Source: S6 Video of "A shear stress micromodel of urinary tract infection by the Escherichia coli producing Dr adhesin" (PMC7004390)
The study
The authors pass suspensions of E. coli through a parallel plate flow chamber, over bladder cells or a protein coating, and follow how bacteria carrying Dr fimbriae (surface adhesive fibres) behave at different shear stresses.

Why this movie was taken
It is part of the tests on human type IV collagen, a basement membrane component and a receptor for Dr fimbriae; no host cells are present. The bacteria are a laboratory strain (AAEC191, lacking type 1 pili) making Dr fimbriae and GFP (green). Three panels show dishes coated with collagen at 20 µg/ml (top left), 2 µg/ml (top right) and 0.2 µg/ml (bottom left); the bottom right holds only a label. Shear stress is 0.06 pN/µm² throughout. The exposure was set so that floating bacteria blur and surface-bound ones appear as spots. Widefield fluorescence, 10x objective; 16 min of flow, sped up 20-fold. Scale bars 50 µm.

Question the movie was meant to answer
How do the bacteria behave over time on surfaces coated with different amounts of collagen at this shear stress?

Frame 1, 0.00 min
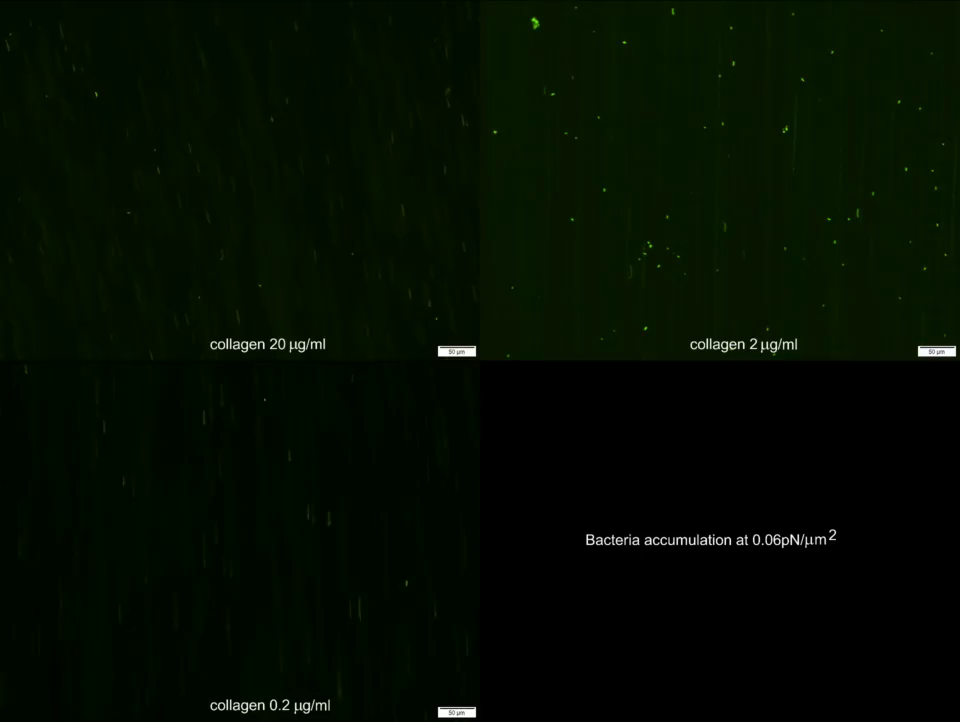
Each bacterium here is a drifting rod that can hold onto collagen only through its Dr fimbriae, fine surface fibres built from repeated DraE adhesin subunits. In other work, DraE binds type IV collagen as well as the host-cell receptor DAF. Without type 1 pili, these cells lack FimH, the adhesin known for its shear-enhanced catch bonds, so capture should depend mainly on Dr fimbriae. Flow supplies cells and also drags on them: a bacterium that comes near the wall must form bonds before it is swept past, and enough of them must last to hold it. Diluting the collagen tests how receptor density sets that balance at one low shear stress, where drag is probably around half a piconewton per cell.

At the start, most cells over 20 and 0.2 µg/ml are still travelling, drawn out into streaks along the flow, with only a few compact spots. The short, bright streaks are probably cells moving slowly close to the wall, and the long, faint ones faster cells higher up. The 2 µg/ml surface already holds dozens of spots and a few clusters. That order does not follow collagen dose, so this dish probably received bacteria before recording began; later gains will be more informative than starting counts.

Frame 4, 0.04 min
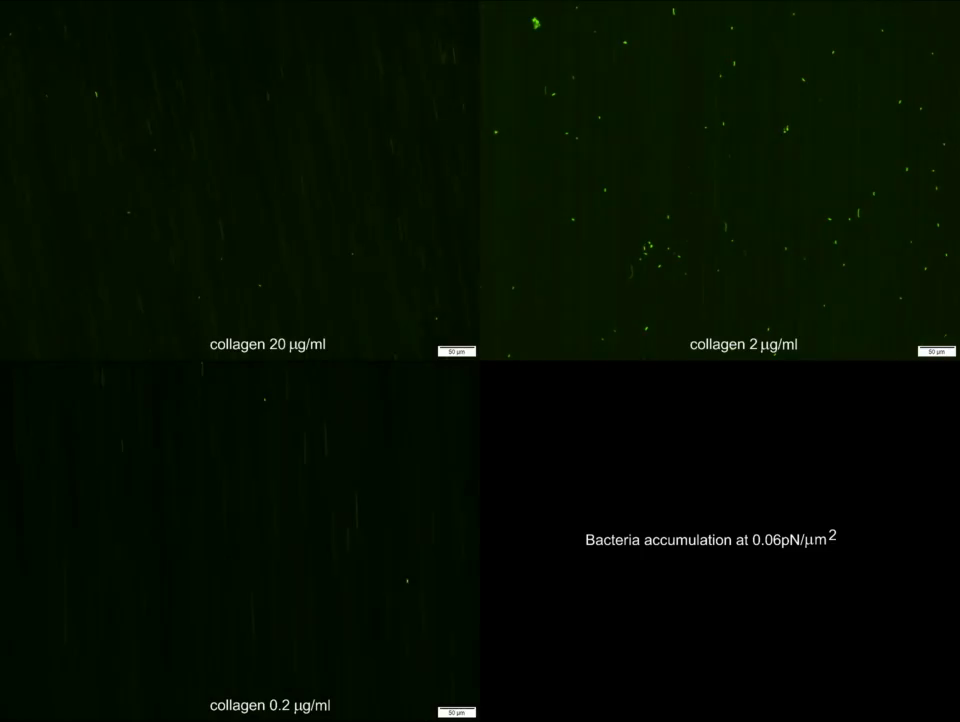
Over these 2 to 3 seconds the bacteria sort into two behaviours: bound cells stay put while the rest are swept past. Two compact cells on 0.2 µg/ml, a handful on 20 µg/ml and nearly all the dozens on 2 µg/ml keep their places, while the streaks around them are replaced by others elsewhere. Even the sparsest collagen can therefore hold an occasional cell for seconds under this drag, probably through several Dr fimbriae sharing the load, although nonspecific sticking cannot be excluded.

No new lasting capture is clear, so most passing cells either travel too high to touch collagen or fail to form a bond that lasts. Over 20 and 0.2 µg/ml the streaks end up longer and fainter, perhaps because the flow is still coming up to speed. On 2 µg/ml a few elongated shapes also stay in place, so they are probably attached long or undivided cells, or cells pivoting on a tether, and not drifting ones.

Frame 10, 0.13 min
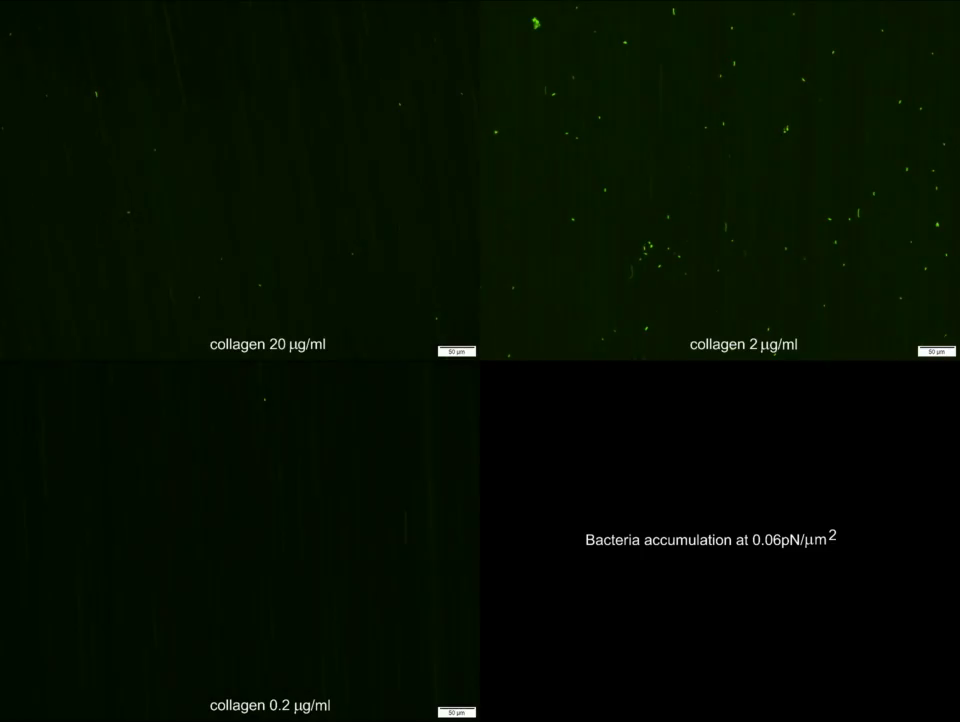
Capture on the densest collagen is becoming visible while the sparsest loses a cell. On 20 µg/ml every earlier bound cell holds, and one bacterium that stopped early in the interval stays put. Two more have appeared near its end, too recently to call firmly bound. These cells probably reached the wall and engaged enough Dr fimbriae before drag carried them on.

On 0.2 µg/ml, one of the two stationary cells lengthens slightly and then disappears, leaving a single bound cell. With few collagen sites within reach, its fimbriae probably formed too few bonds to replace those that broke, although weak nonspecific contact would fail in the same way. The passing streaks over both surfaces are now mostly long and faint, which fits flow still rising, so drag may have helped dislodge it.

On 2 µg/ml nearly all cells remain; one spot brightens, perhaps because a second bacterium landed beside it. These counts are too small to establish a dose effect.

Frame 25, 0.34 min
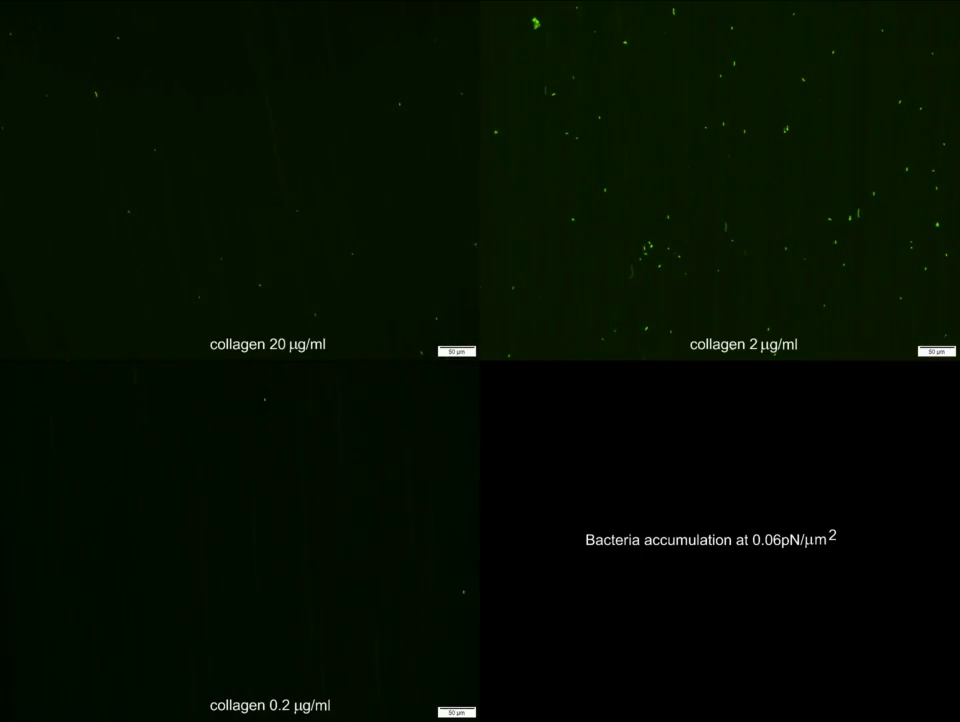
Capture now clearly outpaces loss on the densest collagen. On 20 µg/ml every earlier bound cell holds, including the two that had only just arrived, and about five more bacteria have stopped at scattered sites, at least one of them in place for several seconds. With no visible detachment, even a slow trickle of captures adds up. The cells probably engage several Dr fimbriae soon after touching down, so that one broken bond does not free them. The scatter suggests that each cell is caught by the coating on its own, not recruited by neighbours.

On 2 µg/ml, the settled population stays anchored and gains only about two cells, one of which stops in open space and holds.

On 0.2 µg/ml the single bound cell persists, and a second compact cell appears only at the end, too late to call it captured. These gains begin to follow collagen dose, unlike the starting counts, but differences in how many bacteria reach each surface could also contribute.

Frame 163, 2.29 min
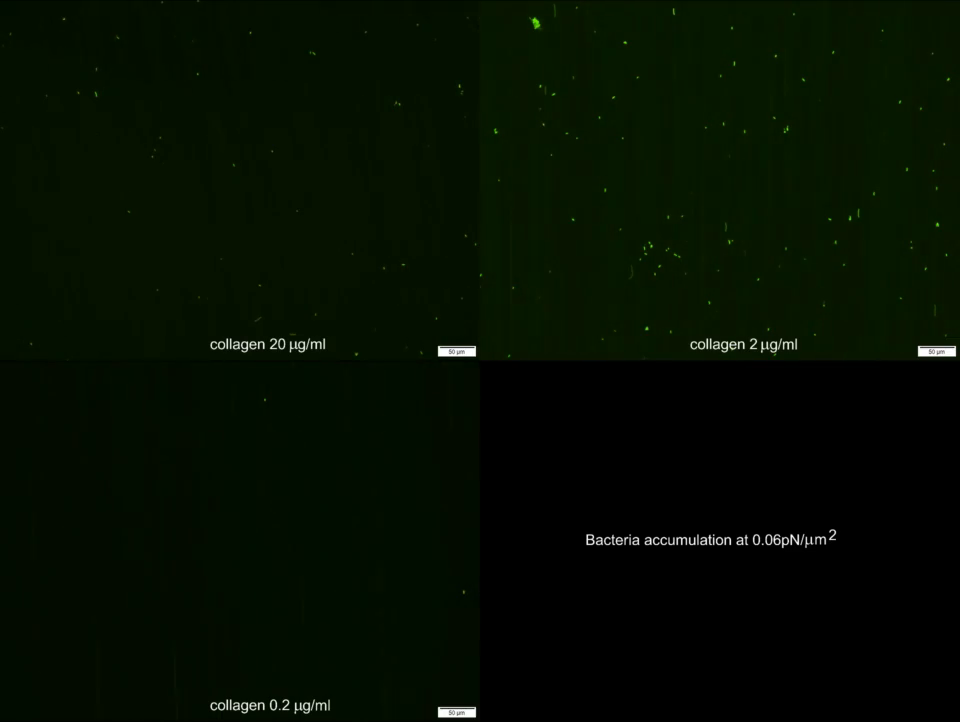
Dr fimbriae are now filling the two richer coatings, because bacteria are being captured there much faster than they detach. On 20 µg/ml the bound population more than doubles in about two minutes, from roughly 18 to nearly 50 cells, while the earlier ones hold. Capture speeds up within the interval, from about 7 cells in the first minute to more than 20 in the last, so more bacteria are probably reaching the wall. On 2 µg/ml the settled population stays anchored and gains about 26 cells, almost as many. With most of both surfaces still bare, free binding sites are unlikely to limit accumulation yet.

On 0.2 µg/ml the late arrival from the last note proves to be a real capture, and both bound cells hold, but no lasting cell joins them. Bacteria still stream past, so supply has not stopped. Most probably meet too few collagen sites to form enough bonds, though delivery to the wall may still differ between dishes.

Most newcomers on 20 µg/ml settle alone, but a few sit within micrometres of bound cells. Chance, patchy collagen or cells arriving together could explain this; growth is unlikely to, since two minutes is too short for division to double the population.

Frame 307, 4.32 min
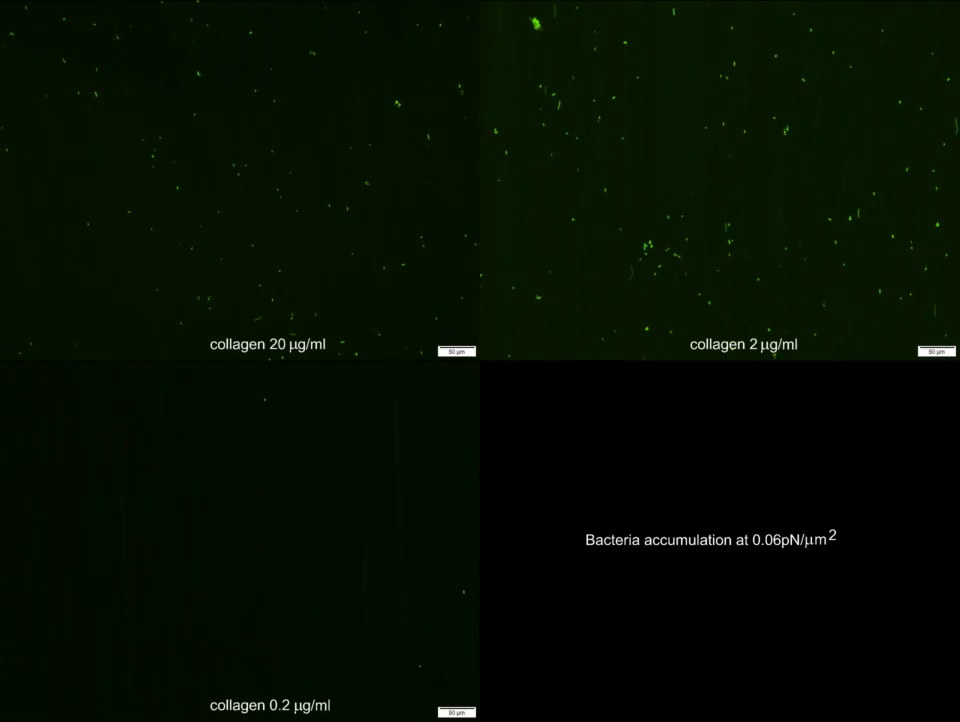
Dr-fimbriated bacteria keep building up on the densest collagen, where capture still far outruns release. On 20 µg/ml the bound population roughly doubles again, from nearly 50 to about 95, while nearly all earlier cells hold. The gain is larger than in the previous two minutes, so binding sites are not running out. More bacteria may be reaching the wall, or those already bound may help catch others, as where a close pair has become a brighter cluster. Most newcomers still settle alone, which favours direct capture by collagen.

On 2 µg/ml the settled cells stay and about 23 more are caught, roughly 11 per minute against 23 per minute on 20 µg/ml. A single spot there becomes a compact group, either from later arrivals or a slowing clump, and elongated bodies lodge and stay.

On 0.2 µg/ml a third bacterium arrives and holds for about a minute. Sparse collagen therefore makes capture rare, but the few cells that do bind can resist this drag for minutes. Gains in this interval now rank with collagen dose, although delivery may still differ between dishes.

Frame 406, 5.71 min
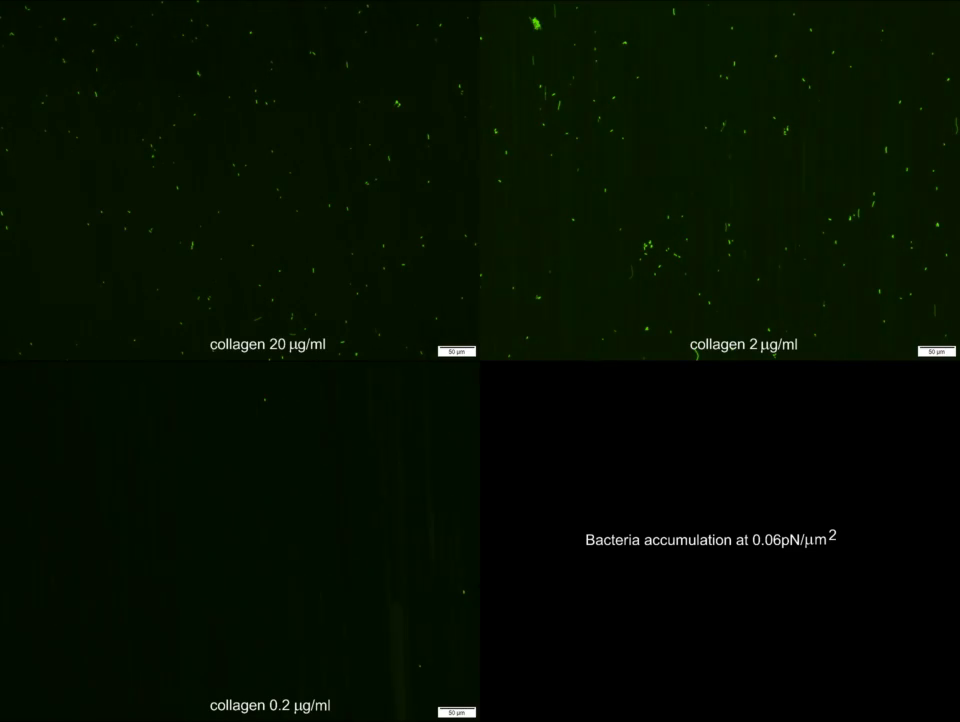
Capture on the densest collagen is still quickening, and nearly all bound bacteria keep their grip. The 20 µg/ml surface gains about 40 cells in 1.4 minutes, close to 28 per minute, up from about 23 per minute in the last interval and 15 before that. A rate that climbs with the population is what recruitment by bound cells would give, but more bacteria reaching the wall would do the same. The newcomers still land mostly alone on open collagen, which favours growing delivery. One small spot does become a brighter, longer body, perhaps through a second arrival.

On 2 µg/ml the settled cells hold and about 16 more join, still roughly 11 per minute, so capture there has neither quickened nor stalled. Several newcomers are elongated, including a long, curved body that stays for about 50 seconds. These are probably filamentous or chained cells; greater length adds drag but also offers more fimbriae for bonding.

On 0.2 µg/ml the third cell proves firmly held, and all three remain while bacteria stream past without joining them. Sparse collagen therefore seems to limit the start of attachment more than its duration, though three cells are few.

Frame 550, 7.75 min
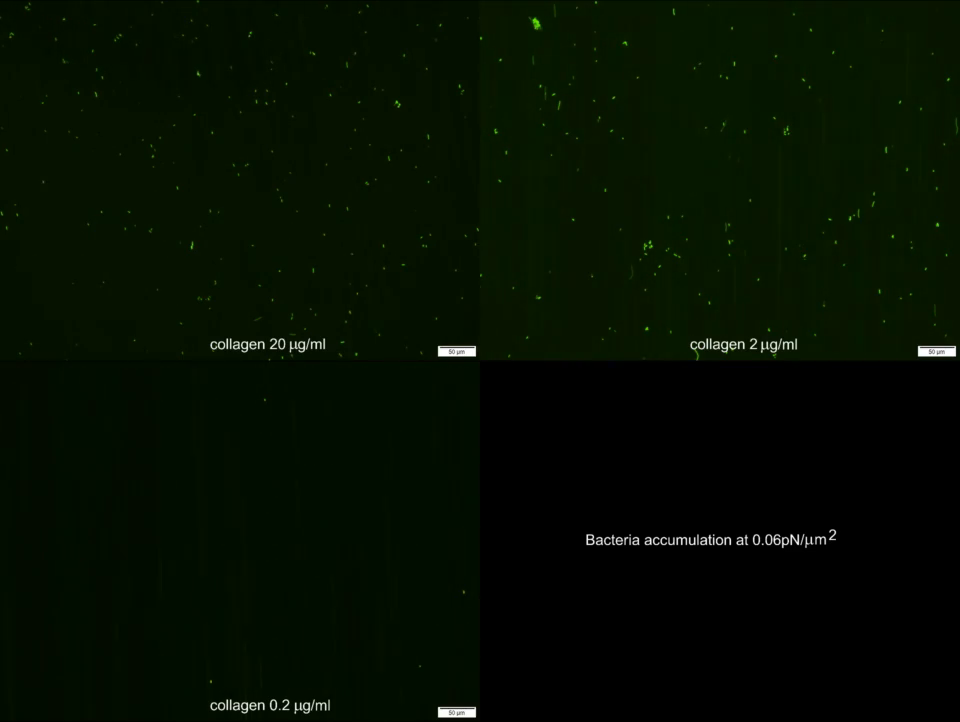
Dr-fimbriated bacteria go on accumulating on both richer coatings, but capture has slowed on each. On 20 µg/ml nearly all bound cells hold and about 40 more settle at scattered sites in two minutes, close to 20 per minute where the last interval gave 28. The rate falls while the bound population grows, which argues against recruitment by bound cells as the main route and fits independent capture from a supply that varies.

On 2 µg/ml almost the whole population keeps its places, clusters included, and about a dozen cells join, near 5 per minute or half the earlier rate. Bacteria still pass over it and most of the surface looks free, so crowding is unlikely to explain the slowing. Probably few spots hold enough collagen for multiple fimbriae to engage, or fewer cells now reach the wall in both dishes. The long, curved body also holds throughout, so its extra drag is matched by its bonds.

On 0.2 µg/ml all three cells remain, and a fourth compact one appears only at the end, too late to call captured.

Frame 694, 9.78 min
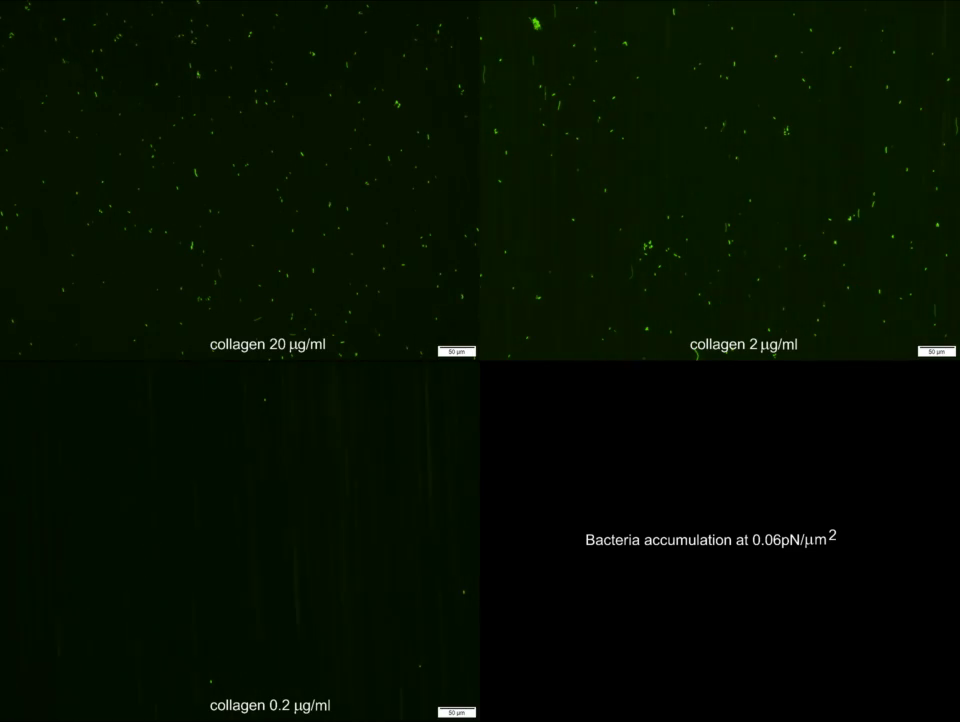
Attachment through Dr fimbriae is behaving as almost irreversible at this drag, so the bound populations now differ mainly in how often new cells are caught. On 20 µg/ml nearly every earlier bacterium holds, and about 45 more settle, mostly alone, bringing the total to almost 220. One bright, elongated body lodges within the first 20 seconds and stays, probably a long cell or an unseparated pair. Dr fimbriae present many DraE subunits along each fibre, each able to recognise type IV collagen (PMC13608002), so broken bonds can probably re-form before a cell comes free.

On 2 µg/ml the clusters and the curved body stay anchored and about 16 cells join, including another curved body and one cell that stops early in open space and holds to the end. The surface is therefore still filling at roughly a third of the 20 µg/ml rate. Its slower rise comes from fewer captures and not from loss balancing gain.

On 0.2 µg/ml the late arrival from the last note proves firmly held, making four bound cells. No lasting fifth joins, although bacteria still stream past. This supports sparse collagen limiting the first contact more than the hold.

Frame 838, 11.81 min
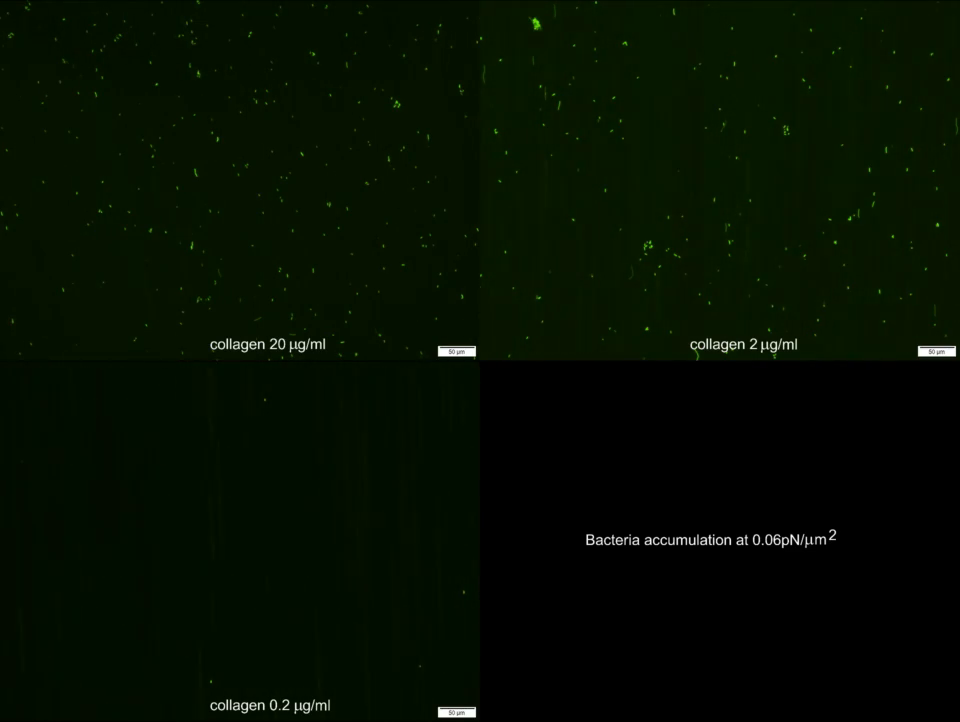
Dr fimbriae still hold almost every captured bacterium, and both richer coatings go on gaining cells. On 20 µg/ml the earlier cells stay anchored while about 30 more settle, mostly singly in the gaps. That is near 15 per minute, down from about 21 in the last interval, although most of the collagen is still bare, so fewer bacteria probably reach the wall. About a minute in, a bright body, either a long cell or a small clump, lodges roughly 10 µm from a bound cell and stays, and the largest cluster also gains a member. A collagen-rich patch, or neighbours slowing the local flow, could favour such sites, but chance would also place some arrivals close to bound cells. Division of a bound cell cannot be excluded after nearly 12 minutes, but a stepwise gain fits arrival better.

On 2 µg/ml the clusters and filamentous bodies keep their places. About a dozen cells join, and one existing cluster gains a member, so capture continues there at about 5 per minute.

On 0.2 µg/ml the same four cells hold under continuing flow and no lasting fifth is clear. The most recent of them has now resisted this drag for about four minutes, so even scarce collagen can support durable bonds.

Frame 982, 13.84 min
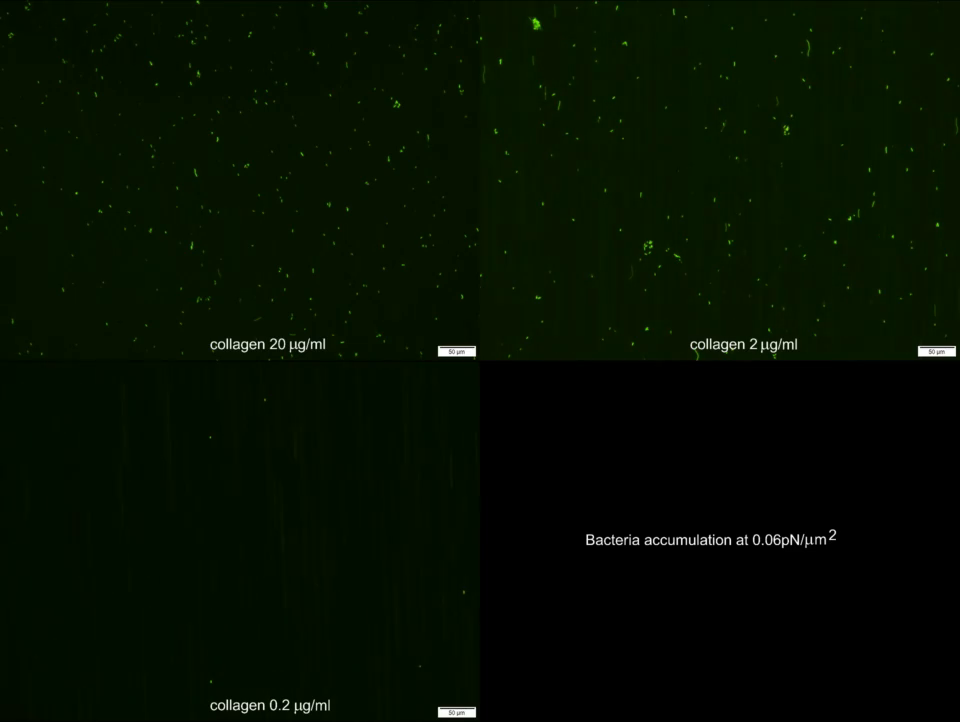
Dr fimbriae keep nearly every bound bacterium anchored, and the sparsest collagen now makes another rare capture. On 0.2 µg/ml the four earlier cells hold, and a fifth compact cell appears late and stays for at least 20 seconds. Scarce sites are therefore still able to catch a cell. Five cells in nearly 14 minutes, with bacteria still streaming past, again point to rare capture more than weak retention.

On 2 µg/ml about 18 cells join, among them two curved bodies: a short one that lodges about a minute in and a longer one half a minute later. Both hold, and the earlier curved ones also stay. Filamentous cells probably bear more fimbriae to share their extra drag. One cluster looks denser at the very end, too late to tell arrival from rearrangement.

On 20 µg/ml about 30 more cells settle and there is no mass release. One bacterium held for about a minute, then comes loose, slides roughly 14 µm along the flow within about 5 seconds and sticks again. Its bonds can therefore fail together, but dense collagen offers new sites so close that the fimbriae catch before drag carries the cell away. Durable holding may rest partly on this quick rebinding.

